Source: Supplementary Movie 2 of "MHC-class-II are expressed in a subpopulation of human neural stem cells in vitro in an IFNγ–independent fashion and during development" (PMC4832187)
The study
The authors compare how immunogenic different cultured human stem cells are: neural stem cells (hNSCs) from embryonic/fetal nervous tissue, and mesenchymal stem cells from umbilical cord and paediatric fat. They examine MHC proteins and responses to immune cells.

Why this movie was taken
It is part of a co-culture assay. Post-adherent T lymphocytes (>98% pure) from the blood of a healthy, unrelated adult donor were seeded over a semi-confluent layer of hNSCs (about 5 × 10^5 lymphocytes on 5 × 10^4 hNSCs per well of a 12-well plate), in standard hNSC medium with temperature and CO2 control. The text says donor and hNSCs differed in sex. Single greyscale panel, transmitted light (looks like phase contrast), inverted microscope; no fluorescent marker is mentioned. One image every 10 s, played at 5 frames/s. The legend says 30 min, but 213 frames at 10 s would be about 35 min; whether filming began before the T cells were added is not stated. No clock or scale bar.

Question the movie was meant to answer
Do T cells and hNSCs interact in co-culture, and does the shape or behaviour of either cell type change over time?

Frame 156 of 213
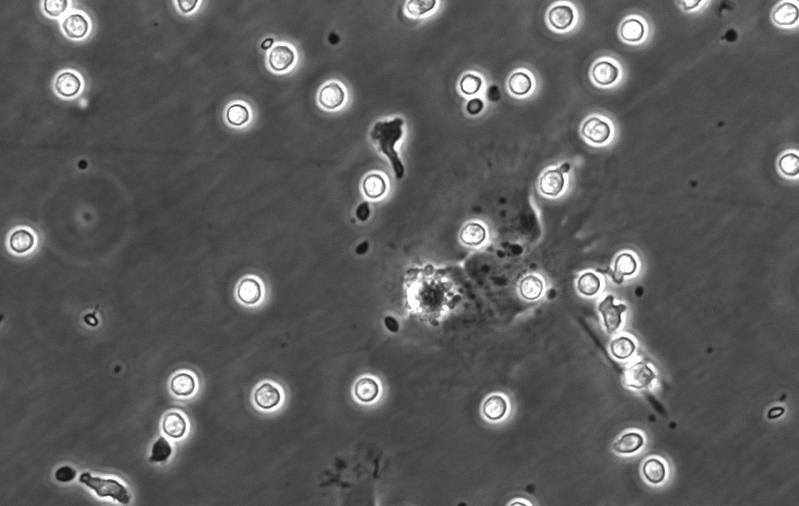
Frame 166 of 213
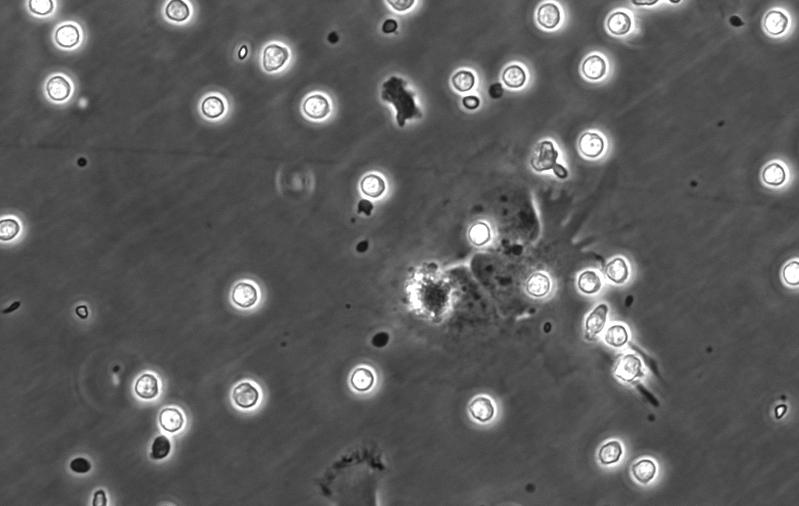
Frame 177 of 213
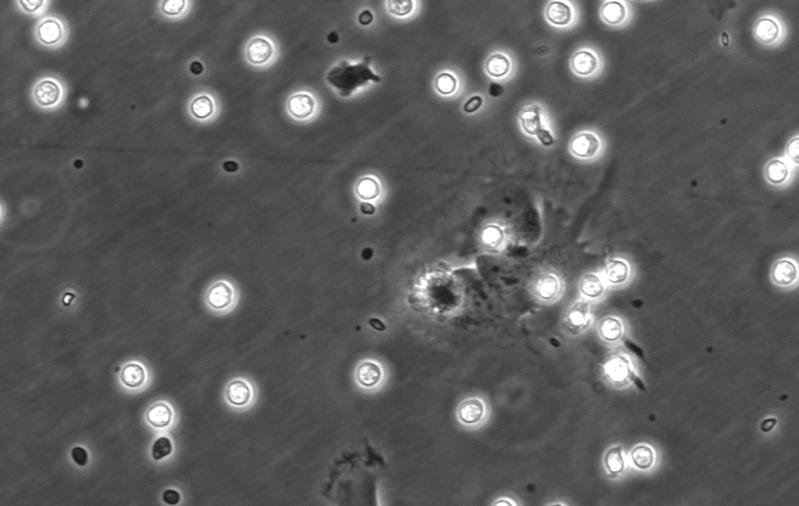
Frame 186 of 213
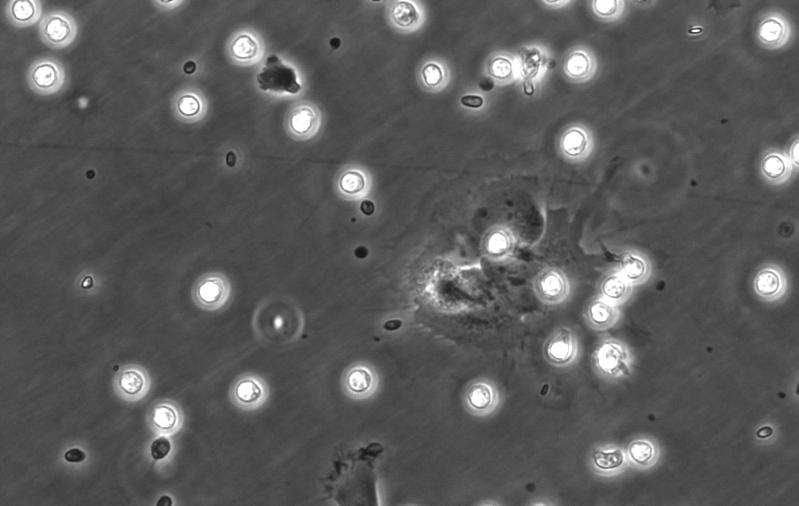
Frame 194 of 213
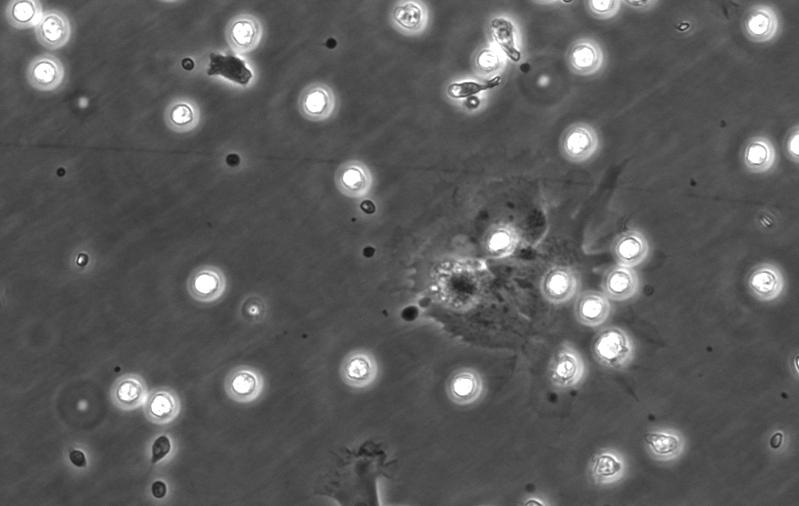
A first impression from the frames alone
Apparent recovery could be a neighbour spreading around the ball, or an entosis-like encounter. Frames: the blebbing ball is hauled onto its neighbour, a bright seam forms between them (from about 156), then a serrated sheet surrounds the ball (177-194) while it is still rounded. The sheet's owner is not visible. Known: detached, Rho-active blebbing cells can push into neighbours (entosis). Inference: true respreading is simplest, but overgrowth by the neighbour or a partial, aborted invasion would look similar. The dark centre at the end is single, with no sign of two daughters, so completed mitosis is unlikely.

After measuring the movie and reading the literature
Collapsed stem cell appears to flatten out again
One of three neural stem cells seen as bubbling balls among T cells seems to stop bubbling and flatten again beside its neighbours within about 13 minutes, with no sign that a neighbour swallowed it, although no live-or-dead stain was used and the owner of the thinnest sheet around it cannot be told.

What cannot be tested comes first: without membrane labels, depth or a death dye, this movie cannot prove who owns the thin sheet or that the cell is alive. Flattening is seen in 1 of 3 blebbing balls (Movie 2: 1 of 1; Movie 1: 0 of 2).

A human neural stem cell loses its long shape and is a phase-bright, blebbing ball by about frame 132. Is its later 'recovery' real, or did a neighbour spread round it, or did it push into a neighbour?

The sequence the first reader described is there. The ball is pulled right onto its neighbours, x=411 to 492 px. A bright wedge forms by about frame 156. A serrated sheet shows from about frame 184 while the ball is still round.

Two details change the reading. There are three neighbours, the nearest a squeezed middle cell. And the ending is not a lone dark centre: over the last minute a smooth oval with one nucleolus-like spot sharpens beside it (contrast -1.5 grey levels at frame 206, -27 at 213), inside what was the ball's own blebbing border. A middle-cell spot followed from frame 60 to 213 and a central-cell spot followed from 141 to 213 end about 75-80 px away. The oval is best read, by inference, as the ball cell's nucleus.

The bright fraction of the ball's rim falls from 0.59 to 0.17; in the two Movie 1 balls it changes little (0.34 to 0.29, 0.70 to 0.69). Against the reading: falling flicker also occurs in a Movie 1 ball that stays round, focus softens late, and the new spot cannot be traced before about frame 207. Movie 1 is too short to be a fair failure: at 9 min the Movie 2 ball was still round too.

I favour respreading of the ball's body (about 0.75). The thin sheet is probably shared: its lower part carries granules that move with the middle cell. Entosis is unlikely (about 0.03): no vacuole, no crescent nucleus, and the ball flattens, whereas published adherent entosis encloses a round cell for hours.

The paper's Fig. 4A uses this cell, stops at the ball, and the text says shrinking hNSCs then died. The later frames do not show death of this one cell by the movie's end. Spreading of blebbing round cells and recovery from T-cell hits are known elsewhere. Cause, T-cell role and later fate are untested.

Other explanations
1) A neighbour's lamella spreads under or around a ball that stays round (about 0.15 as the whole story; about 0.5 that it contributes the lower sheet). For: the sheet shows before the ball flattens; the lower sheet carries middle-cell granules. Against: the ball's rim and blebs go, and a separate oval appears inside its border.
2) Entosis or aborted invasion (about 0.03). For: a blebbing cell is pulled onto a neighbour; in adherent entosis the outer cell puts out a flattened membrane round the invader, and 4 of 13 inner cells later exited (PMC5624876). Against: no closed vacuole, no crescent host nucleus seen, the ball stays at the free edge, and it flattens instead of staying a round inner cell for a first stage of about 1 h. A brief shallow indentation cannot be excluded in 2D.
3) The oval is the middle cell's nucleus coming out from under the ball (about 0.07). For: the ball covered part of that cell. Against: two middle-cell spots, one traced f60-213, end about 75 px away, and at f198 an oval granular region lies right of the ball near them.
4) Mitotic rounding and exit (under 0.05). Against: irregular collapse, blebbing all round, no furrow or two daughters.
5) Focus change alone (about 0.05). Softening is real, but it does not explain the new spot sharpening while T cells stay bright.
6) Dying cell sinking or lysing (about 0.1). Against: a sharpening dark spot and taut concave edge. No death dye, so not excluded.
These overlap and are not meant to sum to one.

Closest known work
Nearest for the likely reading: PMC4773234 (opened by passages), mesenchymal precursors. Same: rounded cells with blebs all round before spreading. Differs: mouse cells freshly seeded, over hours, no prior collapse, no T cells.
PMC4832187 (source; opened by passages): same cell up to the ball; differs in reporting death and not showing what follows.
PMC5624876 (opened by passages), entosis in adherent A431/MCF7: round cell and flattened outer-cell membrane; differs in enclosed vacuole, crescent nucleus, hours-long stages, epithelial junctions.
PMC8410835 (opened by passages), recovery of tumour cells from sublethal T-cell hits (damage half-life about 57 min); differs in damage reporters rather than collapse and flattening.
PMC5655817 (opened by passages), anastasis: shrunken blebbing cells recover hours after toxin removal, caspase shown; neither shown here.
PMC4319716 (opened by passages), hNSC with PBMC: no collapse or time-lapse in the passages returned.
PMC8100528 and PMC4807848: not opened.
Left as new: one hNSC, among T cells, apparently reversing a full blebbing collapse in about 13 min, after the point where the source figure stops.

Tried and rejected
Drift by phase correlation on one small speck gave false jumps of about 7-24 px at f130 and f180, probably passing cells; local tracking used instead, so stage drift is not formally excluded. First T-cell brightness measure found almost no cells; replaced in a check. Tracking the new spot back before about f207 fails (correlation 0.41-0.77). The track of central nucleolus 1 loses contrast at the end, so the second central spot is used. Flicker dropped as decisive evidence: it also falls in a Movie 1 ball that stays round and in the background. Kymographs show edges but not owners. Median images cannot date when the sheet first existed; faint structure may precede f184. Searches on sublethal attack, hNSC killing, respreading, anastasis and agonist-induced rounding found no matching hNSC case.

